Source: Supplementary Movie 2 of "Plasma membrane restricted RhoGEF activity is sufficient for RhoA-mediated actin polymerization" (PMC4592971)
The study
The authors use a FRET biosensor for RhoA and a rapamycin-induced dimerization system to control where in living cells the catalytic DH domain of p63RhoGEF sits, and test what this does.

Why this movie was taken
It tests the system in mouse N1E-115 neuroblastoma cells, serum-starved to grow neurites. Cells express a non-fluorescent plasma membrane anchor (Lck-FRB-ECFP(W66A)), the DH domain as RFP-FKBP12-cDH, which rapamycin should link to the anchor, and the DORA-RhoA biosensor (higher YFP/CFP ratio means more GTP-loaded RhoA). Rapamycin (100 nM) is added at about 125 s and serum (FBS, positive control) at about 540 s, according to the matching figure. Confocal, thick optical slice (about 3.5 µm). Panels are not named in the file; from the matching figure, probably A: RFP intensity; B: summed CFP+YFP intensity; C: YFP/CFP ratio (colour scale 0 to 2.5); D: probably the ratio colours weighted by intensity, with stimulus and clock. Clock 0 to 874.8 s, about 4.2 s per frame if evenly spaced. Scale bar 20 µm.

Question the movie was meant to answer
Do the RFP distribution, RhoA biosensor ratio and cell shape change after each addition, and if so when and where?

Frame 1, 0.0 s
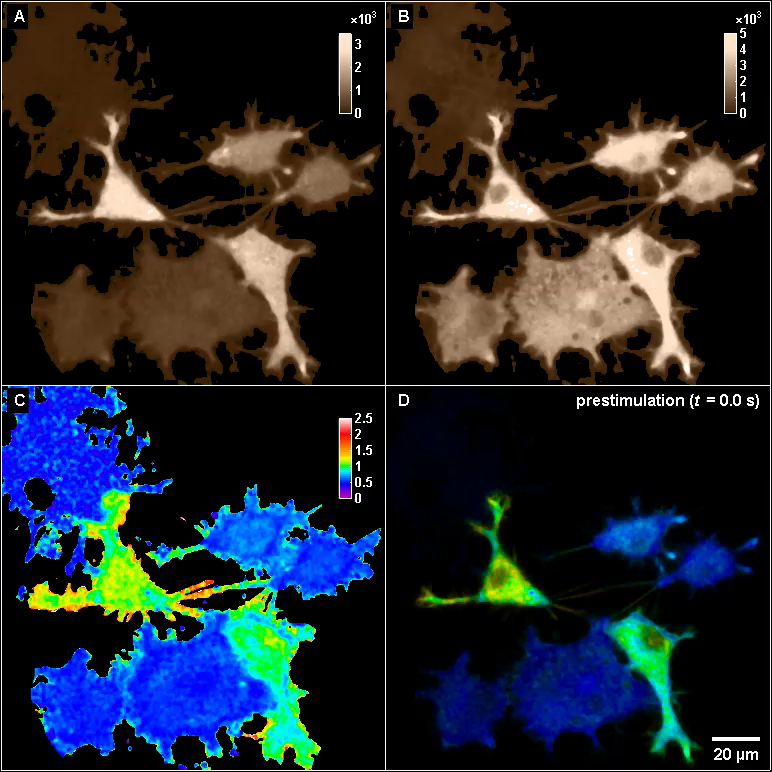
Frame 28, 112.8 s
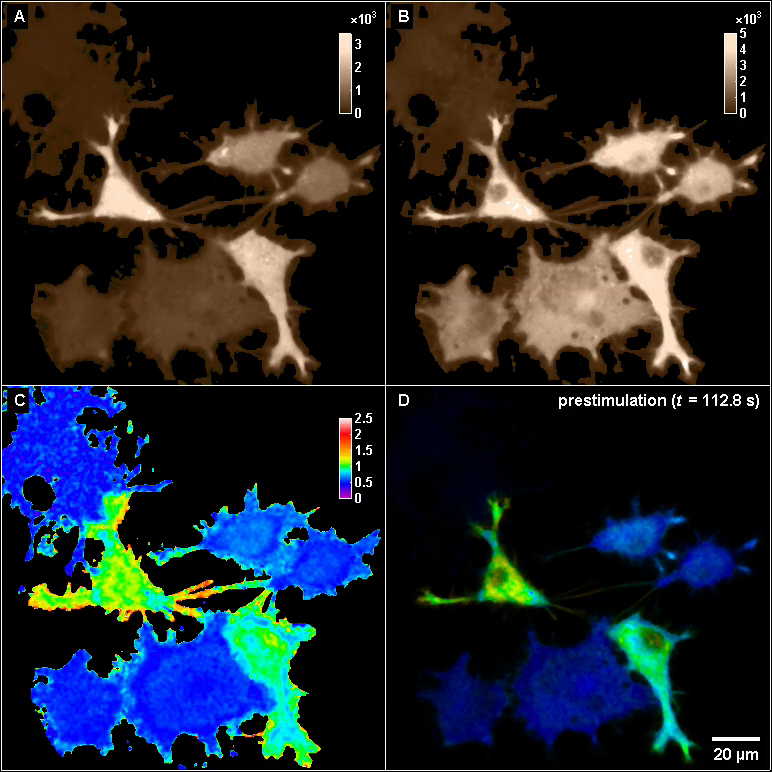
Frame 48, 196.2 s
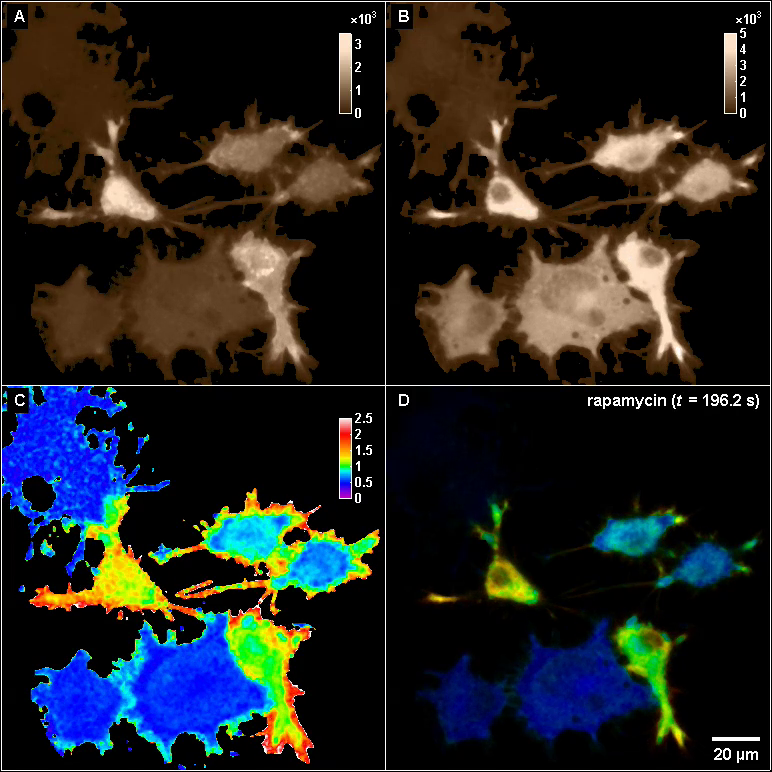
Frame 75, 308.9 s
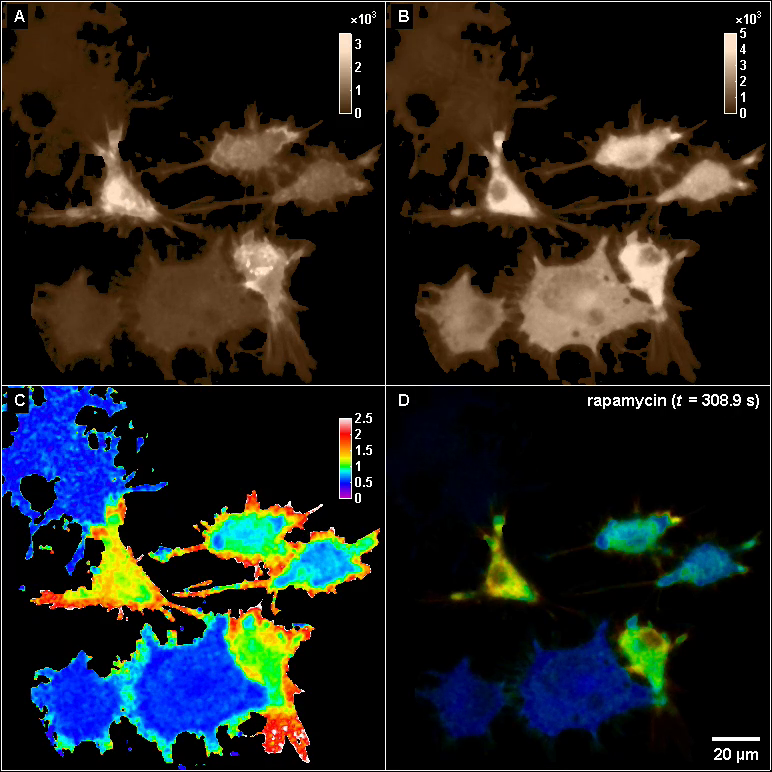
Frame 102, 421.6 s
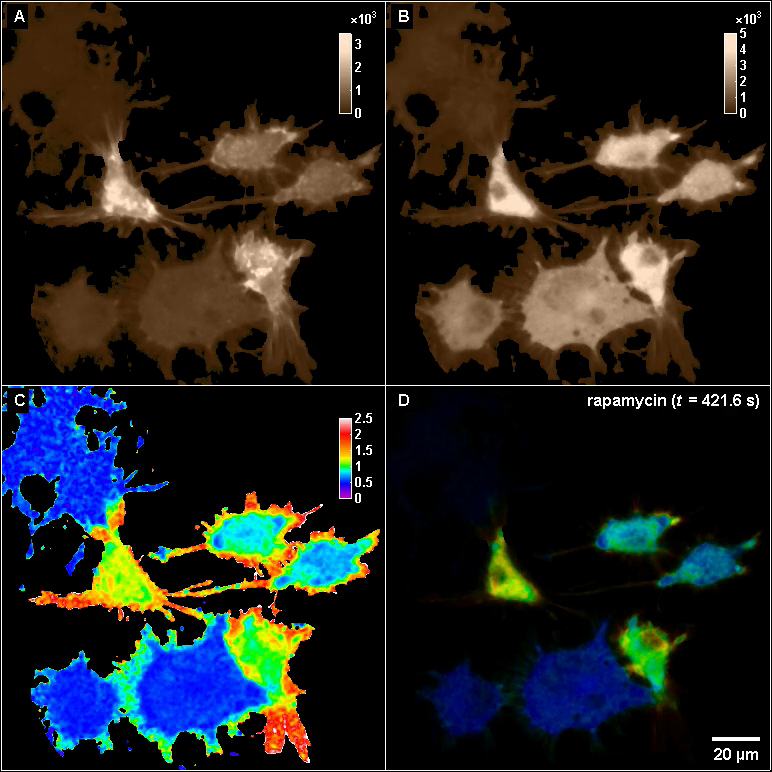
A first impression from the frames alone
A neurite pinches at its base first and traps a cytoplasm packet, which then slides back to the body while a membrane trace stays attached. Seen: after rapamycin the sensor-filled content of the left neurite narrows next to the body, a bright packet is isolated farther out (clear at frames 54-72), and it then merges with the body by about frame 84-90. The thin neurite outline remains to the end. The elongated cell's foot also empties, leaving a streaked fan. Established: RhoA/ROCK/myosin drives neurite retraction, often pictured as the whole process shortening. Inference: contraction here looks like cytoplasm being squeezed out of a still-adherent tube, starting at the proximal end. That could mean contractility is highest, or the tube narrowest, near the body. How a packet beyond a pinch travels inward through it is unexplained.

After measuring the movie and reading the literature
Two neurites of one cell pinch, reopen, empty
After a drug switched on the contraction signal RhoA, both large arms of one nerve-like cell (the other cell with a large arm did not do this) thinned sharply beside the cell body, kept cytoplasm on the far side for about a minute and a half, then refilled and emptied into the body, leaving a faint, mostly empty trace in place.

What cannot be tested here comes first: the file has no inhibitor, actin or myosin marker, volume dye or z-stack, and the pattern occurs in 2 of 3 large neurites, both in one cell. The event can be confirmed; its cause cannot.

After rapamycin, sensor-filled cytoplasm in the triangular cell's left neurite vanishes beside the body, to half by about 159 s and to 0.26 at frame 50, while the tip halves only near frame 60. A packet stays outside. The base then refills as distal content moves inward, and the arm is nearly empty by frame 84-90. The upper neurite repeats this, falling to 0.48 and returning above baseline. The elongated cell does not: its near-body shaft keeps its signal while the foot empties.

Several results go against the first reader's wording. The base does not start earlier than the tip. It was already dim and fading before rapamycin, though about seven times more slowly. Trapping is partial: a third of the arm's content leaves while the neck closes, and clipping of the packet core makes the later plateau approximate. The authors' median filter deepens the apparent pinch.

The remaining trace is rich in RFP relative to sensor, by about fourfold in the emptied tip, as expected of membrane, where rapamycin tethers RFP. That it is still attached to the substrate is inferred from its fixed position.

Why beside the body? Two ideas offered by the reader were tested. Narrowness fails: the upper neurite's narrowest site kept its signal while a thicker part beside the soma lost 70%. A basal RhoA maximum has no support, since base and tip ratios rise alike in the left neurite, although contractility was not measured. The deepest loss lies at the soma's tapered corners and coincides with soma rounding. I therefore favour rounding that draws cytoplasm from the bases, followed by slower tip retraction that refills them. This is inference; loss of focus is not fully excluded.

The paper describes retraction only as area loss with high ratio at tips. Fig. 6a skips the event. Supplemental Fig. S4d plots this cell's area with an uncommented shoulder near 280 s, which fits base refilling.

Rounding with inward withdrawal and thin membranous remnants is known from CB1R-driven Rho/myosin contraction (PMC4179426) and related work (PMC3705140). What is left as new is the brief thinning and refilling beside the soma in two neurites of one cell: real, but a small, untested addition.

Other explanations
1. The narrowest part closes first (about 0.1). Against: the upper neurite's narrowest site (y140, cross-section 2263) kept 1.05 of its signal while a site twice as thick beside the soma (4797) fell to 0.29; the elongated shaft's thinnest measured part kept 0.99. For: the left neurite's narrowest stretch (x84-88) did fall to 0.25.
2. RhoA or contractility highest at the base (about 0.1). Against: left base ratio 1.27->1.88 and tip 1.34->1.88 by frame 44. For, weakly: upper base rises 1.10->1.47, but the upper tip is overlapped by another cell and cannot be compared. The ratio also depends on the membrane share in thin parts, and contractility itself was not measured.
3. Base leaves the focal slice when the soma rounds, then returns (about 0.15). Against: RFP there falls less than sensor, to about 0.6 versus 0.26. But RFP was becoming membrane-bound meanwhile, so this is not decisive; no z-stack.
4. Filter exaggeration of a mild thinning (main cause 0.15; very likely contributes to depth). Against: time-locked and reversible.
5. Tension-driven pearling (about 0.1). For: small beads. Against: no regular spacing.
6. Drift, bleaching, repeated frames as the cause: below 0.02.
Rivals overlap, so numbers need not sum to one.

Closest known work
PMC4179426 (opened), nearest: CB1R agonist triggers Rho/ROCK/myosin contraction; axons retract with a bulb and 'a thin membranous trailing remnant'; cells round, leaving 'retraction-fiber-like remnants', and rounding is blocked by blebbistatin. Same: cell rounding, inward withdrawal, remnant. Differs: receptor-driven; proximal dendrites broaden rather than narrow.
PMC3705140 (opened): NG108-15 pull retraction with bulb or attached retraction fibres. Same: inward pull, remnants. Differs: growth-cone focus.
PMC5660205 (opened): actomyosin circumferential tension narrows fly axons. Same: squeezing principle. Differs: along the whole length, no retraction.
PMC7565476 (opened), review: axons widen for large cargo and then constrict. Differs: organelle scale.
PMC7021812 (opened): N1E-115 retraction, RhoA peak at neurite tips. Same: cell line and outcome. Differs: no pinch in the passages read.
PMC7105375 (not opened, abstract): actomyosin rings set axon diameter.
Left as new: only the transient thinning beside the soma with refilling, in two neurites of one cell. All ten searches were used; they cover titles and abstracts of open papers, and papers were read by passage, so absence is weak evidence.

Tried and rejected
Base-first onset: against. Narrowest-site-first: against in the upper neurite and elongated shaft, for only in the left neurite. Complete trapping: not supported, about 35% leaves during closure and the packet core is clipped. Severing: content later passes through. Basal RhoA maximum: not supported. Same pattern in the elongated cell: no. Smaller processes of the right-hand cells and the elongated cell's upper corner: viewed only, not measured; no comparable pinch-and-refill noticed. Original pixel size: not recoverable, so the filter was simulated at three sizes.

